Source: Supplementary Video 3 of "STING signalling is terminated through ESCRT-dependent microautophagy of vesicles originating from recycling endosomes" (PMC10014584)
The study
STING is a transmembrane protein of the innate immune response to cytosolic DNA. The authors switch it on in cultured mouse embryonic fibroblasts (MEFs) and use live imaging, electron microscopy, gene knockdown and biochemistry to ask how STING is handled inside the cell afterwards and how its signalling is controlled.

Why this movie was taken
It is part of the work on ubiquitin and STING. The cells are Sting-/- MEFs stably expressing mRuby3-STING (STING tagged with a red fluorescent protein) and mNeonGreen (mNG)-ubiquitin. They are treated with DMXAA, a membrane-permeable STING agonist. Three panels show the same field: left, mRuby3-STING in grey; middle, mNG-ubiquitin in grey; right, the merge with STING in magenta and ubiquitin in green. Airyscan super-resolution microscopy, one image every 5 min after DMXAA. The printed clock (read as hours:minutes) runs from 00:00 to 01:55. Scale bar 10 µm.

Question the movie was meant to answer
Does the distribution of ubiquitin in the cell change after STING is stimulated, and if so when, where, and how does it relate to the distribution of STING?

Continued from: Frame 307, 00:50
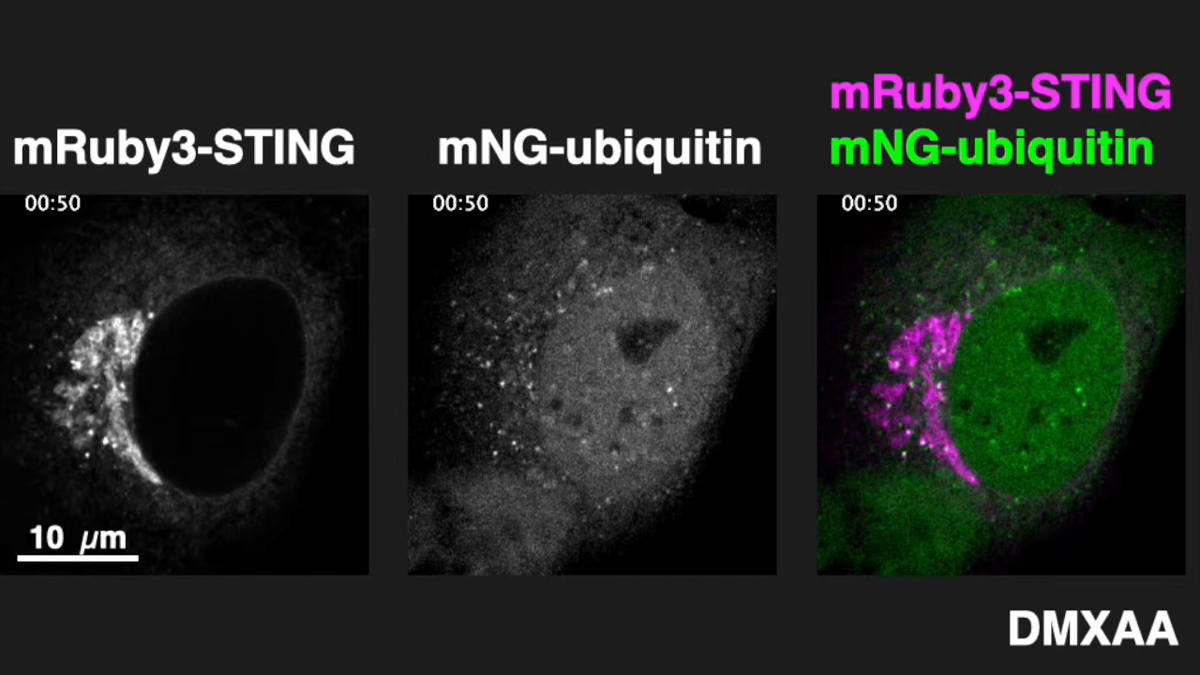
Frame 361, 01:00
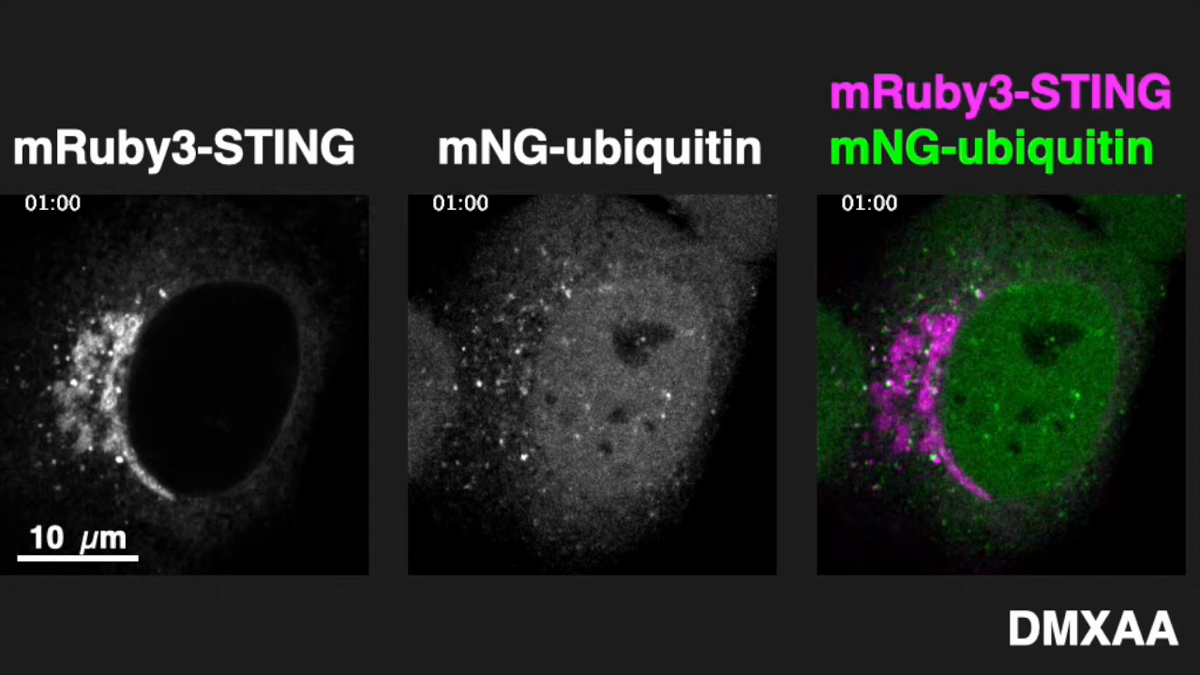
Activated STING is increasingly found in small, separate bodies, and ubiquitin's brightest puncta now coincide with several of them. By 01:00 the mRuby3-STING ribbons look thinner and more broken up, with more puncta among and beyond the outer clumps, as expected if STING is moving from the trans-Golgi into vesicles or endosomes. A ribbon and a thin strand along the nucleus persist, so exit is incomplete.

The strongest mNG-ubiquitin puncta grow larger by 01:00, and about 70–77% of the brighter ones now meet a STING peak, against 35–42% expected by chance. Three of the strongest match STING puncta: at the compartment's outer side, near its lower end, and at the upper nuclear margin, where earlier puncta lacked STING. This favours conjugates building up on post-Golgi STING membranes, perhaps as a signal for the ESCRT machinery, though neighbouring proteins could carry the ubiquitin.

The neighbouring cell changes shape and position while this cell's nucleoli stay sharp, so its comings and goings are that cell's own movement and say little about focus in this one.

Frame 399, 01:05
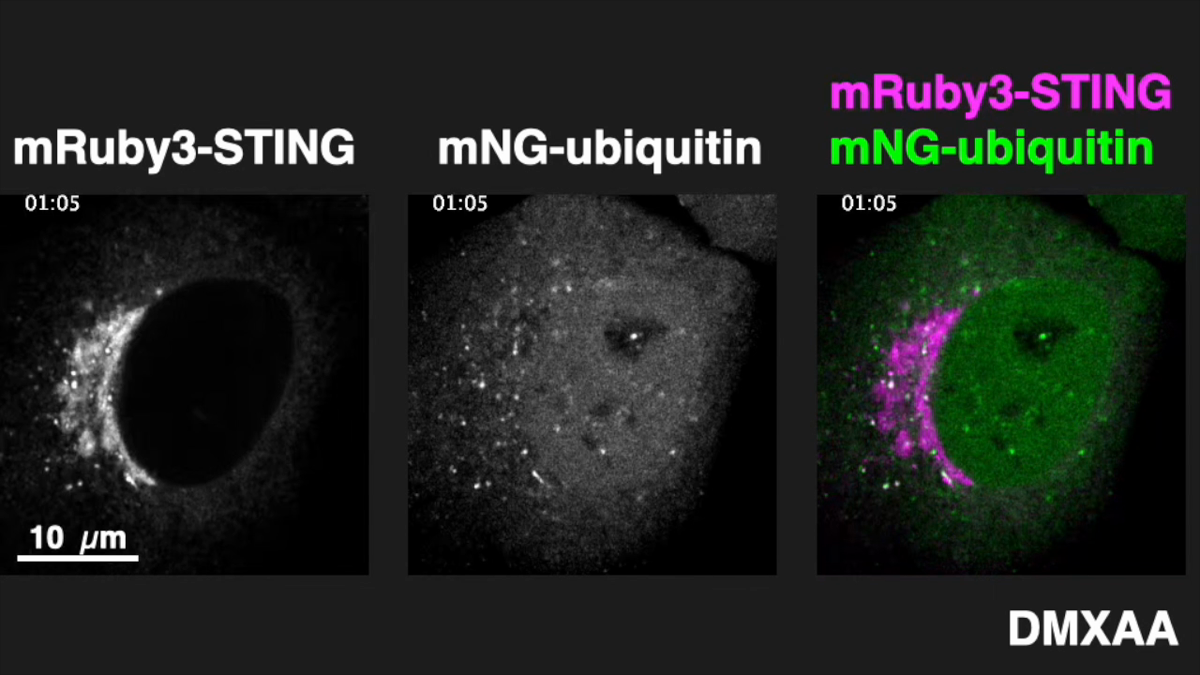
Activated STING now sits with ubiquitin in bodies clear of the Golgi-like compartment, supporting a post-Golgi site for the conjugates. At 01:05, a few compact puncta carrying both mRuby3-STING and mNG-ubiquitin lie in the cytoplasm below the outer clumps, and a bright double-positive spot remains at the outer side. These are probably endosomes or carriers, where ubiquitinated cargo could be gathered for ESCRT sorting, but ubiquitin on neighbouring proteins would look the same. A short double-positive streak beside the lower ribbon could be a tubule or a carrier moving during the scan.

The STING compartment continues to flatten toward the nucleus, reaching about 4.5 µm from the nuclear envelope, and its inner ribbon looks smoother and more continuous, still largely without ubiquitin enrichment. The smaller nucleoli have faded and the cell outline has changed, so a modest focal shift or cell movement may contribute. The ubiquitin spot that was faint within the large nucleolus at 01:00 is now bright; it lacks STING and is probably unrelated to its trafficking.

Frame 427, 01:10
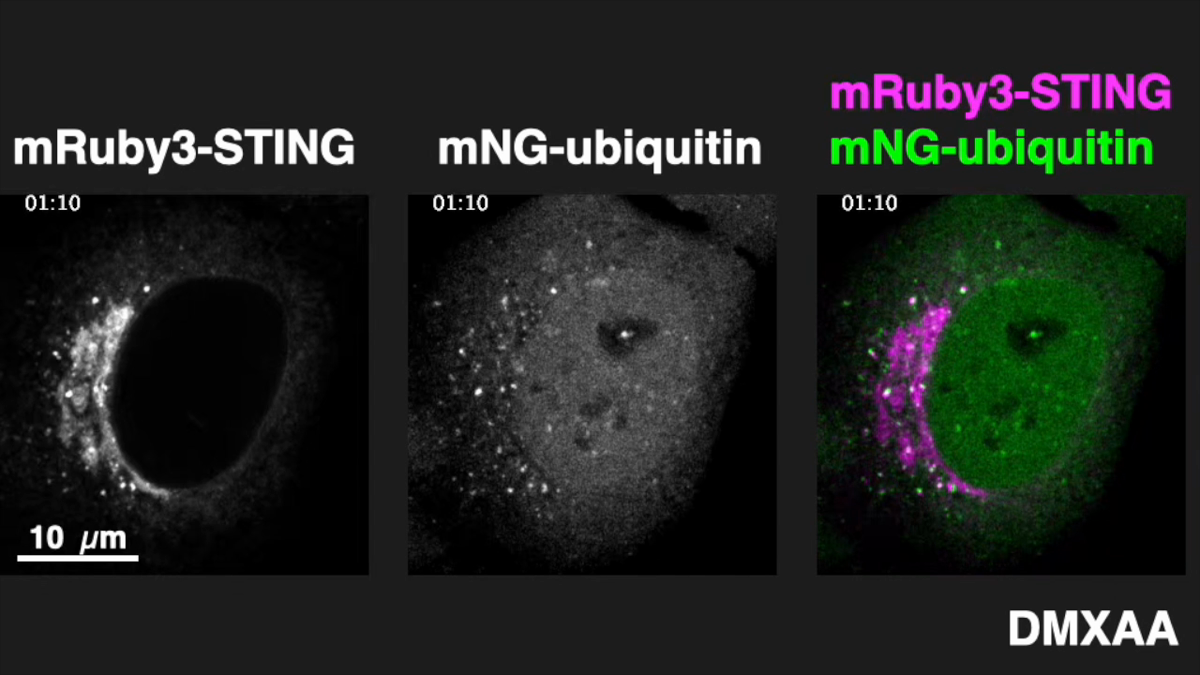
Activated STING continues to gather in rounded bodies around the Golgi-like compartment, and ubiquitin coincides with the brightest of them at both ends. By 01:10 a compact mRuby3-STING punctum at the upper nuclear margin carries mNG-ubiquitin, the double-positive spot at the outer side is still bright, and several small double-positive bodies lie beside the lower ribbon, where the streak was at 01:05. The streak may therefore have been a carrier or tubule that moved or rounded up, although a 5-min gap cannot link them. The clustering suggests endosomes or carriers collecting near the exit side of the Golgi, where ubiquitinated cargo could be sorted.

The STING ribbons look more open, with looped outer clumps and a thin strand reaching farther along the nucleus, but still without general ubiquitin enrichment. The smaller nucleoli are sharp again, so a slight focal change could explain some of this opening. Some ubiquitin puncta still lack visible STING, so the two pools overlap only in part.

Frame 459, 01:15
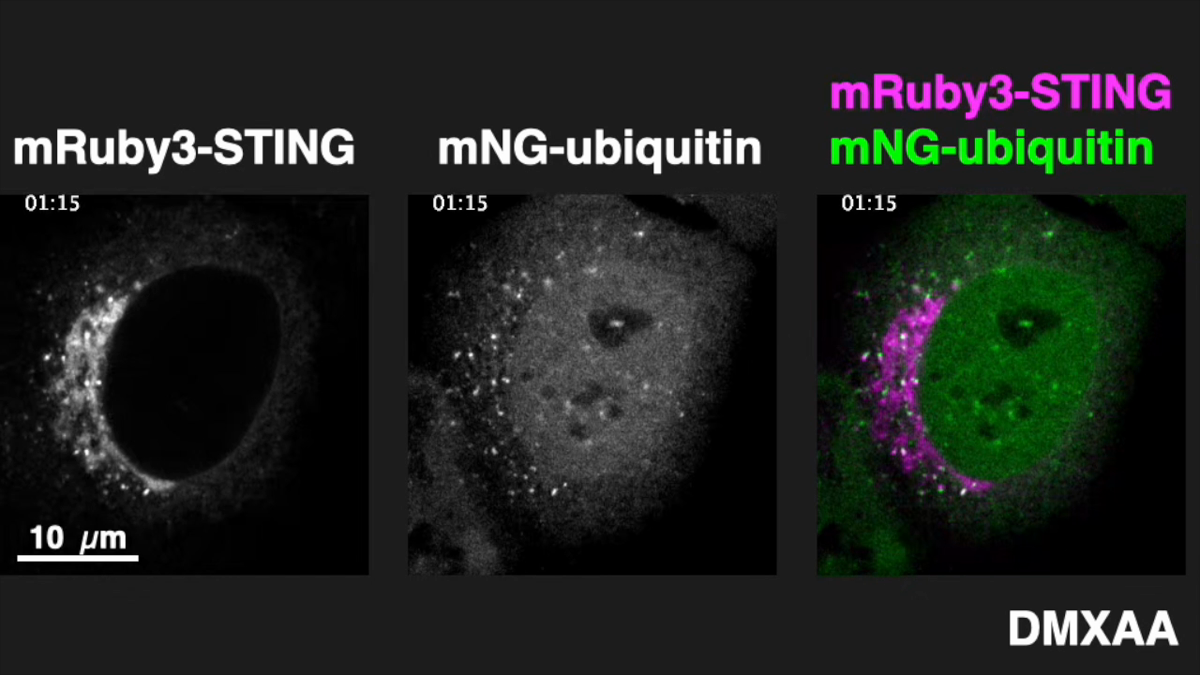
Activated STING and ubiquitin still meet at discrete points, but these double-positive bodies are mobile or short-lived rather than fixed stations. By 01:15 the bright spot at the compartment's outer side is no longer evident at its earlier place, and the compact punctum at the upper nuclear margin has become a dimmer smudge. Meanwhile mNG-ubiquitin coincides with small mRuby3-STING puncta within the upper clump, along the inner ribbon, at the lower outer edge and beside the strand's tip. This turnover would suit endosomes or carriers moving around the Golgi, although 5-min sampling cannot separate movement from loss and new formation.

The STING network looks more closely packed and granular, with its loops less distinct, and it lies closer still to the nucleus, within about 3.6 µm of the nuclear envelope. Since 00:45, when it reached more than 6 µm, it has flattened almost without pause, so this is a lasting change of shape rather than flicker in focus. STING leaving its outer part, or the Golgi itself being drawn in, could produce it. Most ribbon membrane still lacks ubiquitin enrichment, and several puncta above the compartment carry little or no STING.

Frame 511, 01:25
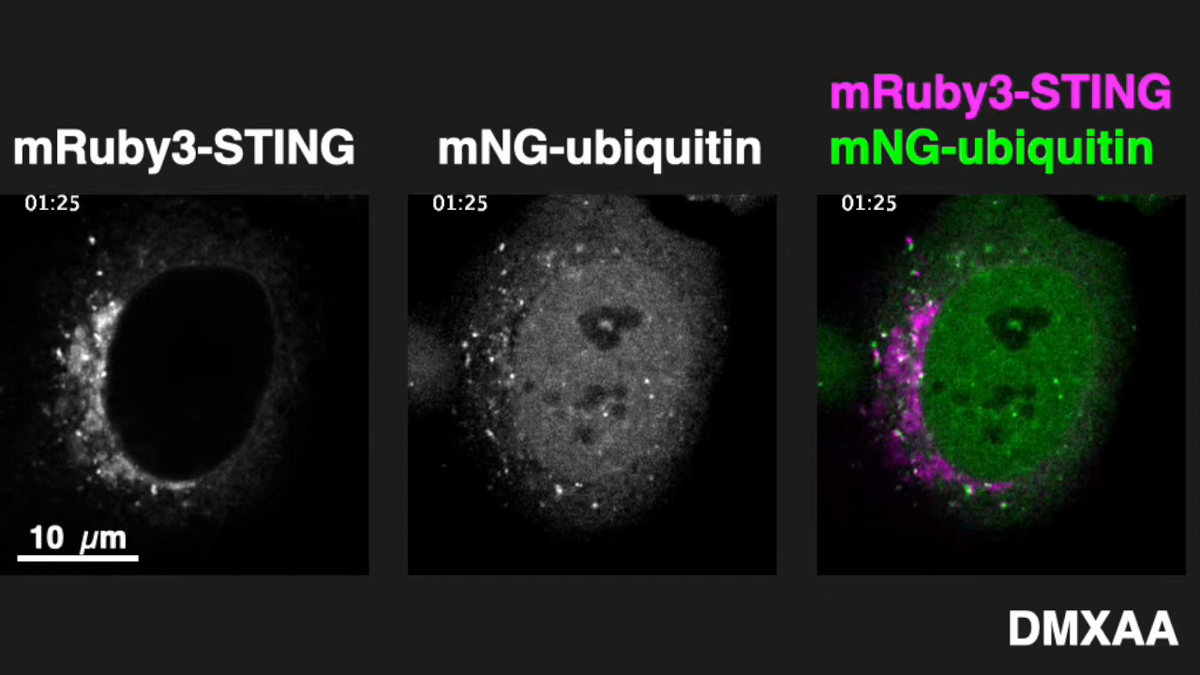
Activated STING is spreading into bodies farther from the Golgi-like compartment, and ubiquitin accompanies many of them. At 01:20 mRuby3-STING separates into an inner ribbon along the nucleus and outer clumps, with mNG-ubiquitin-positive puncta along their outer edge and two small STING bodies clear of the upper end. By 01:25 the compartment is thinner and more broken, and STING puncta lie farther out above it, consistent with continued export into endosomes or carriers. Earlier fragmentation reversed, and the cell's outline has drawn in here, so a focal or shape change may contribute.

In several bodies the two signals sit side by side rather than fully overlapping. Ubiquitin conjugates could occupy one domain of a STING-containing endosome, or a neighbouring vesicle, but movement between the two channel exposures would give the same offset. Most ribbon membrane, including the strand now reaching farther beneath the nucleus, still shows little ubiquitin, while double-positive puncta lie just outside it.

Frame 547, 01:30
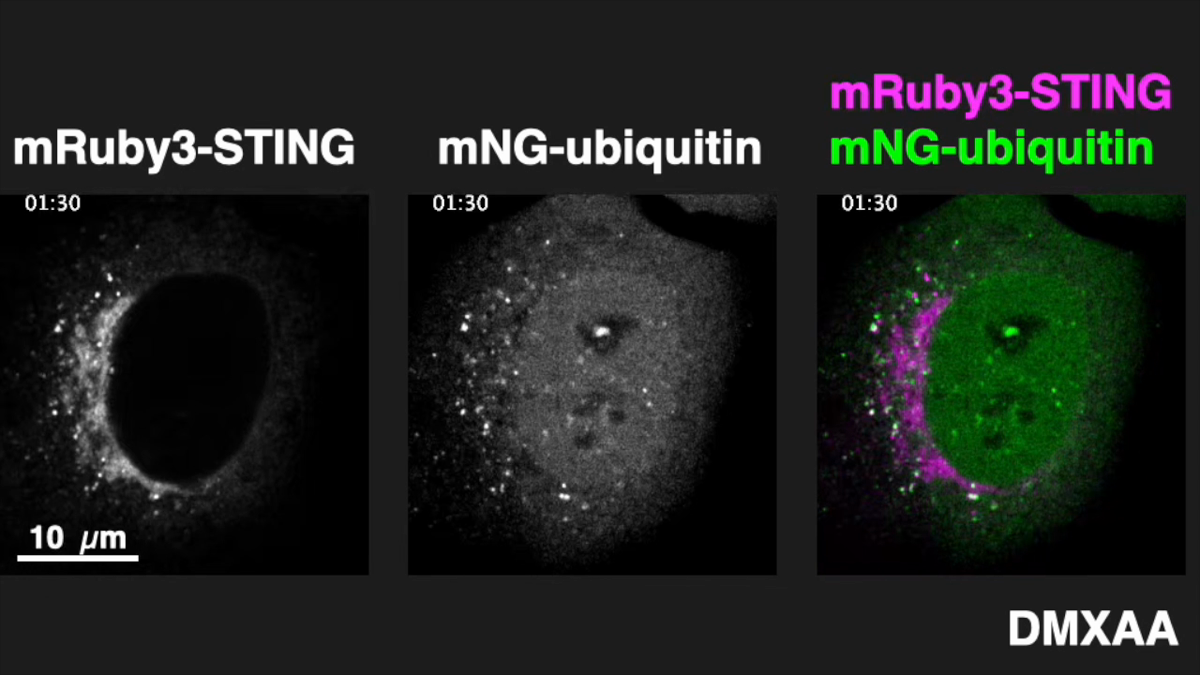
Activated STING now divides more clearly into a Golgi-like ribbon and a scatter of separate bodies outside it, and bright ubiquitin puncta coincide with many of those bodies. At 01:30 mRuby3-STING forms a smoother, more continuous band along the nucleus, with bright puncta above its upper end and along its outer side. mNG-ubiquitin puncta are more numerous and brighter through the cytoplasm on this flank than at 01:25. Several coincide with STING puncta at the outer edge and below the nucleus, while the band as a whole stays unenriched. This fits STING-containing endosomes accumulating ubiquitinated cargo after Golgi exit, although some ubiquitin puncta still carry little visible STING.

The cell profile is suddenly broader, and the ubiquitin focus in the large nucleolus is as bright again as at 01:20, so a small focal or shape change probably dimmed the signals at 01:25 and restored them here. The thinning at 01:25 was therefore partly temporary, but the band remains dimmer than the network of the first half hour. The nucleolar focus still lacks STING, so it is probably separate from STING sorting.

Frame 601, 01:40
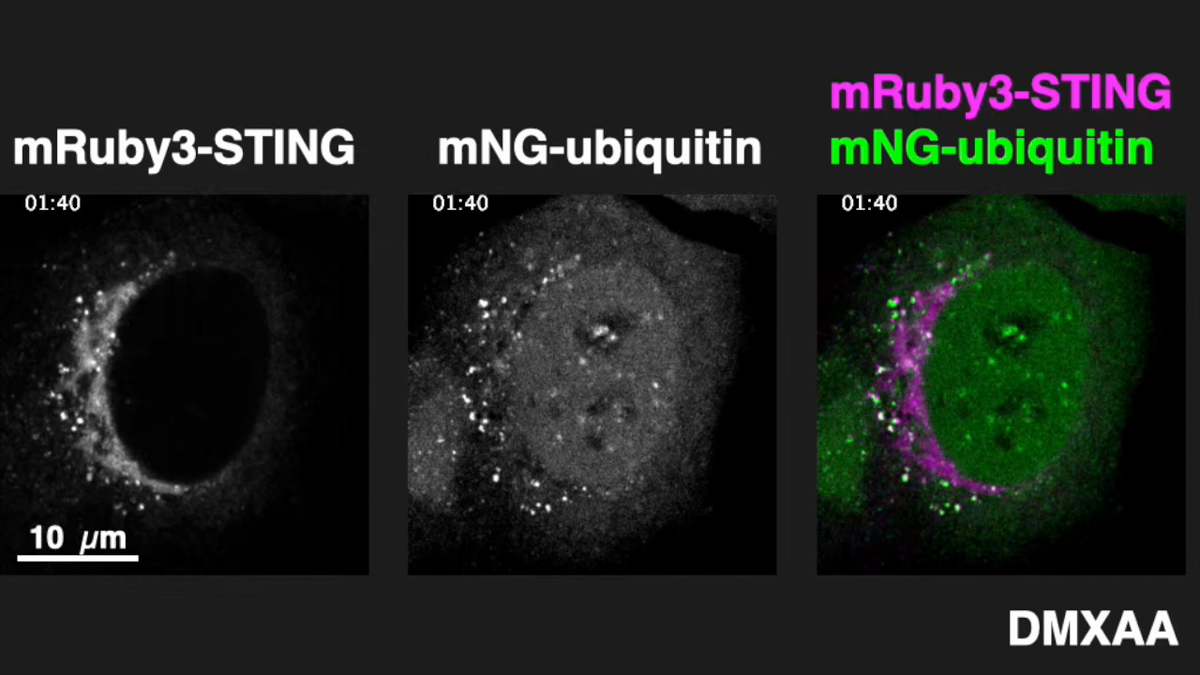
Ubiquitin conjugates are now concentrating on STING-containing bodies that border the Golgi-like compartment, rather than through the compartment as a whole. Over these 10 min the strongest mNG-ubiquitin puncta become about a fifth brighter and slightly larger. By 01:40 they form an arc along the outer side of the STING ribbon, from the upper nuclear margin to a group below its lower end. Many match small mRuby3-STING puncta, some with weaker STING than ubiquitin, while the ribbon stays intact and mostly unenriched. Endosomes clustering or fusing around the Golgi as they collect ubiquitinated cargo would explain this, though conjugation could also be rising on existing bodies.

The neighbour's body returns at 01:35 and enlarges by 01:40, yet the bright puncta persist, so a focal change cannot explain most of the accumulation. STING signal holds level over these 10 min, but it is only about half of what it was at 00:05–00:20. Degradation could have begun to contribute to that loss, and so could bleaching; these frames cannot separate them. The nucleolar ubiquitin focus splits into several spots, still without STING.

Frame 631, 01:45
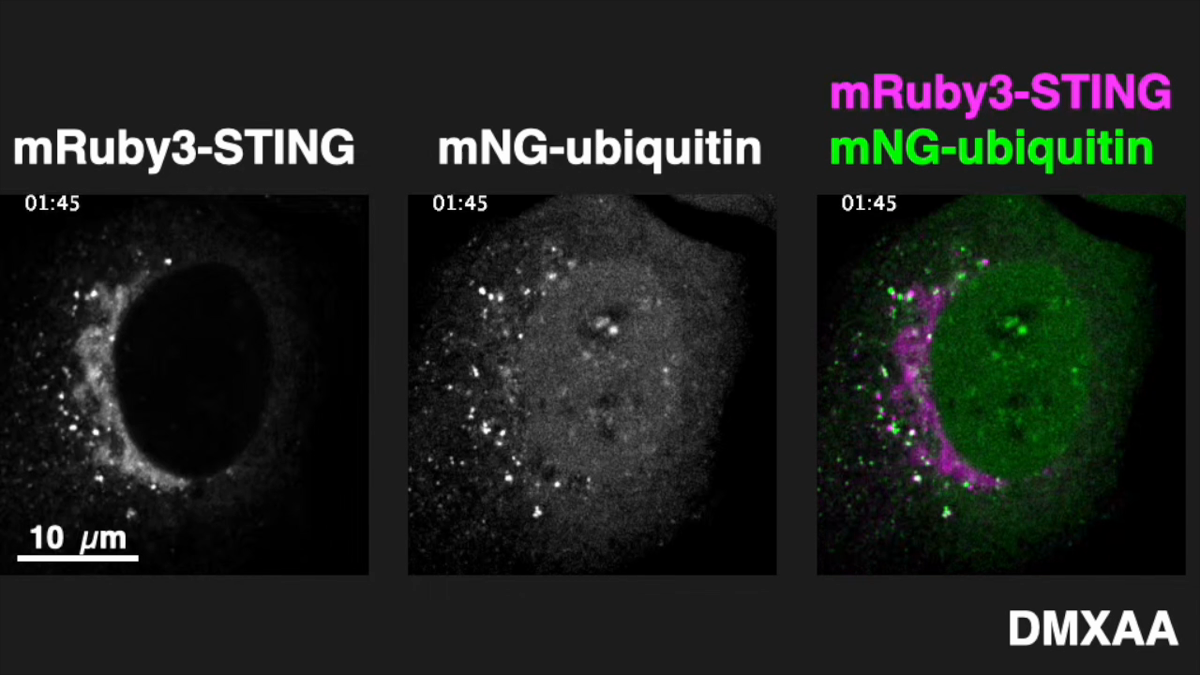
Ubiquitin stays concentrated on STING-containing bodies around the Golgi-like compartment, but these bodies now look more dispersed than the compact arc at 01:40. Bright mNG-ubiquitin puncta still flank the outer side of the mRuby3-STING ribbon and many coincide with STING, while a tight double-positive cluster lies below the nucleus, clear of the ribbon. That cluster could be endosomes docking together or one endosome with several ubiquitin-rich domains. A bright STING punctum at the upper nuclear margin carries little ubiquitin, so STING-containing bodies differ in ubiquitin content, perhaps because conjugates are added or removed as they mature.

Fine STING and ubiquitin puncta appear in the outer cytoplasm just as the neighbour's body vanishes and the smaller nucleoli fade, so a focal change probably explains much of the apparent spreading, and the softer ribbon. The strongest ubiquitin puncta are as bright as at 01:40 despite this, so the conjugates have not been lost. The ribbon persists largely without ubiquitin enrichment, and its softening here is not itself evidence of STING degradation.

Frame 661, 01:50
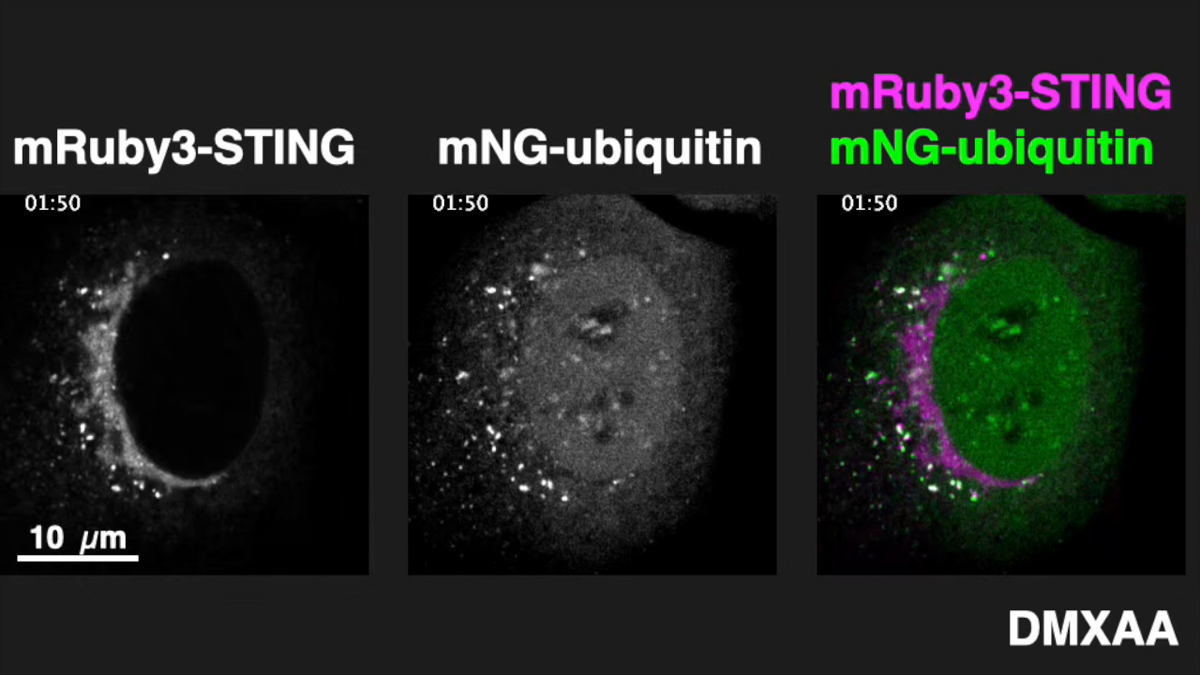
STING and ubiquitin now coincide more closely, in brighter bodies lining the outer side of the Golgi-like compartment. Near its upper end, where the two signals mostly sat side by side at 01:45, several bodies now carry both, and a row of double-positive bodies lies just outside the lower ribbon. The tight cluster below the nucleus is gone from its earlier place; it may have moved or separated into that row, but 5-min sampling cannot tell. Mixing of ubiquitin-rich domains within STING-containing endosomes, or their fusion, would explain the closer match. So would less movement between channel exposures, so the earlier offsets need not mean separate vesicles.

The STING ribbon is narrower and smoother, with a strand reaching farther beneath the nucleus, and remains mostly unenriched in ubiquitin. Its narrowing could reflect continued export, but the smaller nucleoli sharpen again, so focus may contribute. The STING punctum at the upper nuclear margin still has ubiquitin beside it rather than over it, so the bodies are not uniform.

